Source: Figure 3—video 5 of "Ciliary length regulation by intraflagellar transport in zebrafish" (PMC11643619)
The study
The authors made a zebrafish line expressing Ift88-GFP, a fluorescent component of the intraflagellar transport (IFT) complex, from a heat-shock promoter, and used it to film IFT in cilia of several organs in living larvae.

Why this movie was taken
It is one of five movies, one per cilium type; this one is of skin epidermal cells. The fish is wild type carrying Tg(hsp70l:ift88-GFP), heat shocked at 37 °C for 4 h, anaesthetised and embedded in agarose. The stage is not stated for this file (epidermal cells were filmed at 30 hpf or 4 dpf). Single panel, greyscale: bright signal is Ift88-GFP, which is enriched in cilia. Spinning-disc confocal, 100x objective, single focal plane, 200 ms exposure, about 0.24 s per frame by the printed clock, which runs from 0 to 47.76 s. Scale bar probably 10 µm (from a general movie note). Some frames in the file are repeats.

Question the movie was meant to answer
Can Ift88-GFP be followed in the cilia of living skin epidermal cells, and how does its signal behave over time?

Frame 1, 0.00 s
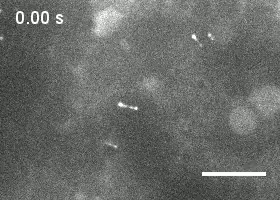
Epidermal cells of the zebrafish skin carry short, solitary cilia, and here at least four show Ift88-GFP along them, two alone and two lying within 3 µm of each other. A cilium makes no protein of its own. In other cilia, IFT trains containing Ift88 (an IFT-B subunit) load at the basal body, ride kinesin-2 along the axonemal microtubules to the tip, are remodelled there, and return on dynein-2, carrying tubulin and other cargo. Heat shock has loaded the cells with tagged Ift88, so the movie can test whether trains can be followed in such small cilia, and how fast and steadily they run.

At the start, Ift88 is already inside the cilia and unevenly spread. The central cilium, about 3 µm long if the bar is 10 µm, has a large accumulation at one end, a smaller one at the other, and weaker patchy signal between. The larger is probably the basal pool and the smaller the tip, but one frame cannot fix polarity or show transport, and both stores saturate, which hides their true ratio. The close pair are shorter in this plane, perhaps because they tilt out of it. The diffuse haze and rounded bodies, some only about 4 µm across, probably reflect unassembled Ift88-GFP in cells or nuclei, plus out-of-focus tissue and autofluorescence.

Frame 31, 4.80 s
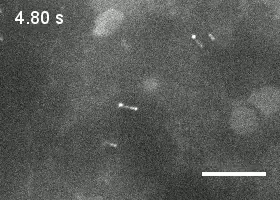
IFT trains are already running in the central cilium. A patch of Ift88 lying 0.75 µm from the larger store at the start moves steadily to about 2.1 µm from it by 3.1 s, and at about 2.9 s another leaves the same store and is roughly 1 µm out by 4.8 s. They travel at about 0.3 to 0.4 µm/s, within the 0.3 to 0.7 µm/s reported for mammalian IFT and far below the roughly 2.2 µm/s of Chlamydomonas (PMC4171540, PMC7652414). Because these trains start at the larger store, that end is probably the ciliary base and the other the tip, where trains would be remodelled. Both stores stay in place while trains pass between them.

The left cilium of the close pair does the same: Ift88 moves from 0.5 to 1.5 µm beyond its compact end pool in the first 3 s. Its neighbour's brighter end evens out with the other within about 2.5 s; Ift88 may have left it, or this short cilium may have tilted slightly. The cilia keep their positions and lengths, so the movement is not growth or beating. The haze dims steadily, as bleaching would make it.

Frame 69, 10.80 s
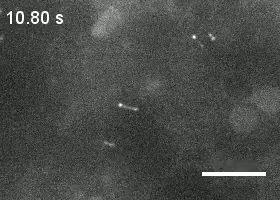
A train completes its run along the central cilium. The Ift88 patch that left the larger store near 2.9 s is a separate mid-shaft spot by 5.8 s and reaches the far store by about 8.9 s, close to 2 µm at a steady 0.33 µm/s; another follows it from about 6.7 s. A fainter patch moves the other way, from near the far store at 3.8 s to near the larger one by 7.9 s, at about 0.4 µm/s. That is what a returning dynein-2 train would do, though it is close to the noise. Crossing trains explain why the shaft looks patchy at some moments and continuous at others. The far store starts to weaken after about 9 s. In the lower cilium, the brightest Ift88 is no longer confined to one end.

The skin also shifts briefly in depth, from about 8.2 to 9.1 s. The right cilium of the close pair almost disappears and its neighbour's shaft fades, just as another short cilium sharpens below the bright upper cell body, and all reverse together. A cilium could hardly disassemble and rebuild within about 1 s, so tissue movement or focal drift is likelier. That makes tilt or defocus the better explanation for the right cilium's earlier loss of its end spot.

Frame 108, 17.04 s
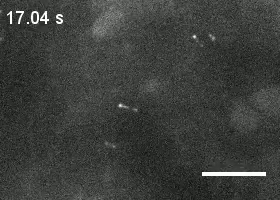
The central cilium sends out another train, larger than the last. Ift88 bulges from the basal-side store at about 13.9 s and moves along the shaft at about 0.3 µm/s, so that by 17.04 s it stretches from the store to mid-shaft, with a gap of about 0.7 µm still empty ahead of it. Before that, at 11 to 12 s, a fainter patch was already beyond mid-shaft and moving the same way. The far store meanwhile falls to about half between 9 and 15 s while the larger one barely changes, so more Ift88 is probably leaving the presumed tip than arriving; bleaching alone would hit both, although a slight tilt could contribute.

Other cilia carry trains too. In the left cilium of the pair, Ift88 leaves the compact end store at about 13 s and is nearly 1 µm out by 17 s, at about 0.2 µm/s. In the lower cilium, a patch travels 0.8 µm between 9.6 and 13.0 s, at 0.25 µm/s, toward the end on the same side as the central cilium's far store. The close pair stay visible, so the skin is steady here and these movements are not focal changes.

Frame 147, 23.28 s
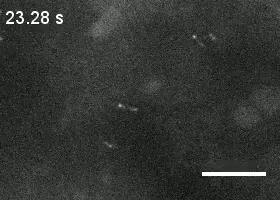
The train that left the larger store near 14 s crosses the central cilium's shaft. Its front is about 1.6 µm out by 19 s, fills most of the shaft for a while, and by 23.28 s its Ift88 lies as an elongated patch against the far store, with the gap now behind it. It appears to slow over the last part, perhaps because trains bunch before turning round. A faint patch also runs back into the larger store between about 17 and 20 s at 0.33 µm/s, probably a returning train. In Chlamydomonas one outgoing train splits into about 2.4 returning ones (PMC5662288), which would make returns dim. The larger store dims late in the interval, through unloading, bleaching or slight defocus.

The depth shift recurs from about 18.2 to 20.0 s: the pair's right cilium fades, the left one's far shaft dims while its end spot stays, and both recover by about 20.4 s. The left shaft is probably tilted out of the plane. The central cilium stays sharp through this shift, so its pattern is trustworthy here. In the lower cilium, Ift88 drifts back along the shaft from 18 to 23 s, starting with the depth shift, and an outward patch sets off at about 21 s.

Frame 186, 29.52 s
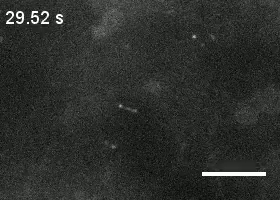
A single strong IFT train leaves the central cilium's larger store and closes the gap. Ift88 bulges from the store at about 25.2 s, separates as a compact patch by about 27.5 s, and at 29.52 s lies about 1.5 µm out, roughly two thirds of the way to the far store, moving at a steady 0.29 µm/s. So the gap fills from the larger store outward, not by trains returning from the other end. The shaft behind it is thinner, and fainter Ift88 ahead of it moves the same way. This is the clearest train so far, and it strengthens the reading of the larger store as the ciliary base, since anterograde trains start there.

The skin shifts in depth a third time, from about 24.2 to 26 s: the pair's right cilium almost vanishes while the short cilium below the upper cell body reappears faintly. The central cilium stays in focus and the train keeps its pace after the shift ends, so the shift did not create it. At 29.52 s the left cilium shows Ift88 at both ends with a dark shaft between. That could be standing pools with few trains, but this tilted cilium cannot exclude defocus. In the lower cilium, an outward patch arrives by about 25 s, and the brightest Ift88 now lies at the end on the same side as the central cilium's far store.

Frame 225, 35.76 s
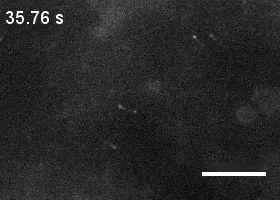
The strong train reaches the far end of the central cilium. Its Ift88 is about 2.1 µm out by 31.7 s and merges with the far store, which becomes an elongated patch while the shaft behind it empties by about 32.6 s. Crossing the 2.5 µm between the stores thus took roughly 7 to 8 s. A weaker patch follows from about 0.9 to 1.6 µm between 32.6 and 34.8 s at about 0.4 µm/s. Then Ift88 leaves the larger store again at about 34.6 s, and by 35.76 s it extends toward mid-shaft, leaving a gap of about 1 µm before the far store. The larger store dims by about a quarter as this train sets off, faster than the surrounding haze fades, so some of its Ift88 has probably just been dispatched.

The base therefore releases trains repeatedly rather than continuously, and they look separate when few are on the shaft. The left cilium of the close pair keeps its end store while its shaft comes and goes; a slow outward drift of about 0.2 µm/s suggests another train, but its neighbour's outline changes too, so small shifts in depth remain possible.

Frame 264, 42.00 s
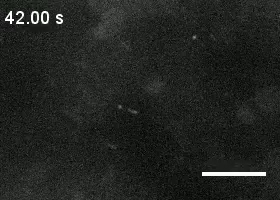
More trains head outward along the central cilium. As the cilium comes back into focus near 38 s, a patch of Ift88 lies about 1 µm from the larger store, and it reaches about 2.2 µm by 42.00 s, at 0.37 µm/s. A second one follows from about 1.1 µm at 40.8 s. Together they make the elongated patch against the far store at 42.00 s, with a gap of about 1 µm behind it, because no bright train has left the larger store to refill the shaft. The reversal of the gap since 35.76 s is thus the passage of trains toward the presumed tip, not a switch of direction.

Skin movement or focal drift interrupts the view from about 36.7 to 37.8 s, this time the opposite way: the central cilium almost vanishes and the pair's right cilium sharpens, whereas the earlier shifts faded the right one. The central cilium and the pair therefore lie at different depths. The larger store comes back weaker relative to the far one than before, which may be a lasting small change of focus as well as loss of Ift88. By 38.88 s the left cilium of the pair is again mostly an end spot.

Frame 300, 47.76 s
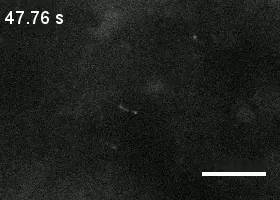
The trailing train arrives at the far end of the central cilium and a new one sets out. The elongated patch shortens as its Ift88 reaches about 2.4 µm by 44.6 s and joins the far store. At about 44.4 s Ift88 begins to leave the larger store again, moving at about 0.26 µm/s, so by 47.76 s it runs from that store to about mid-shaft, leaving a gap of roughly 0.7 µm before a compact store at the other end. A faint track joins both stores in between. The pattern repeats that at 17 s and 35.76 s because each time a fresh train has just departed. The close pair is reduced to the left cilium's end spot, while the right one is lost in the background, probably through defocus and bleaching rather than disassembly.

Over 48 s, then, Ift88-GFP trains can be followed in living epidermal cilia. In the central one they leave the same store again and again and take about 6 to 8 s to cross, at roughly 0.3 to 0.4 µm/s; the few apparent return trains are fainter and move at a similar speed. The two stores are now almost equally bright.

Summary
Epidermal cilia depend on IFT trains to move cargo along their axonemes. In other cilia, trains containing Ift88 go out on kinesin-2 and return on dynein-2. Here four or more short cilia hold Ift88-GFP from the start, and the central one, about 3 µm if the bar is 10 µm, has a store at each end. Patches of Ift88 repeatedly leave its larger store and travel to the other: the clearest depart at about 2.9, 13.9 and 25.2 s, a weaker one at 34.6 s, and another is on its way from 44.4 to 47.76 s. They cross in about 6 to 8 s, the slowest perhaps 10 s, at roughly 0.3 to 0.4 µm/s. The shaft looks gapped at the far side when a train has just left (17, 35.76, 47.76 s) and gapped behind it when it has nearly arrived (23.28, 42.00 s). Fainter patches run the other way at about 0.3 to 0.4 µm/s. The larger store is therefore probably the base. No growth, resorption or beating is evident. Depth shifts at 8.2 to 9.1, 18.2 to 20.0, 24.2 to 26 and 36.7 to 37.8 s make cilia fade and return, the last in the opposite direction. Signal falls throughout, consistent with bleaching, with defocus contributing.

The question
Yes, in the central cilium. Ift88-GFP marks both a persistent store at each end and moving trains between them, and the train that leaves at 25.2 s can be followed nearly end to end at 0.29 µm/s. The speed lies at the low end of mammalian IFT, 0.3 to 0.7 µm/s (PMC4171540). It is also about half the outward speed of roughly 0.6 µm/s in ear crista cilia filmed with the same line, where the base is visible and outward trains are the brighter ones. The left cilium of the pair and the lower cilium show slower outward movement, 0.2 to 0.4 µm/s, but tilt would shorten the apparent distance. Return transport is only suggested: its tracks are few and close to the noise. One cilium for 48 s cannot give a population speed or departure rate.

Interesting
1. The balance between the central cilium's stores changes: the larger is about twice as bright as the far one at 14 to 24 s, after the far one halves between 9 and 15 s, yet the two are equal by 47 s. Ift88 may leave the tip faster than it arrives and later the reverse, or the cilium may have tilted, since part of the later change follows the 36.7 s depth shift (low to moderate confidence). A basal-body marker and fast z-stacks would separate these and confirm polarity.

2. The close pair's end spots lie only about 2.7 µm apart. They could belong to neighbours across a border or to one cell with two cilia (spacing fairly sure, ownership unknown). A membrane label with a centriole marker would tell.

3. All four clear cilia lean broadly the same way, spread over about 40°, and in the three where outward-type movement can be followed the trains start from the same side. If that end is the base, neighbouring cells place their bases alike, which could reflect planar polarity, flattening under agarose or chance (low confidence with so few cilia, and the lower one also shows backward drift). Mapping many cilia and basal bodies against the body axis, in wild type and planar polarity mutants, would test it.

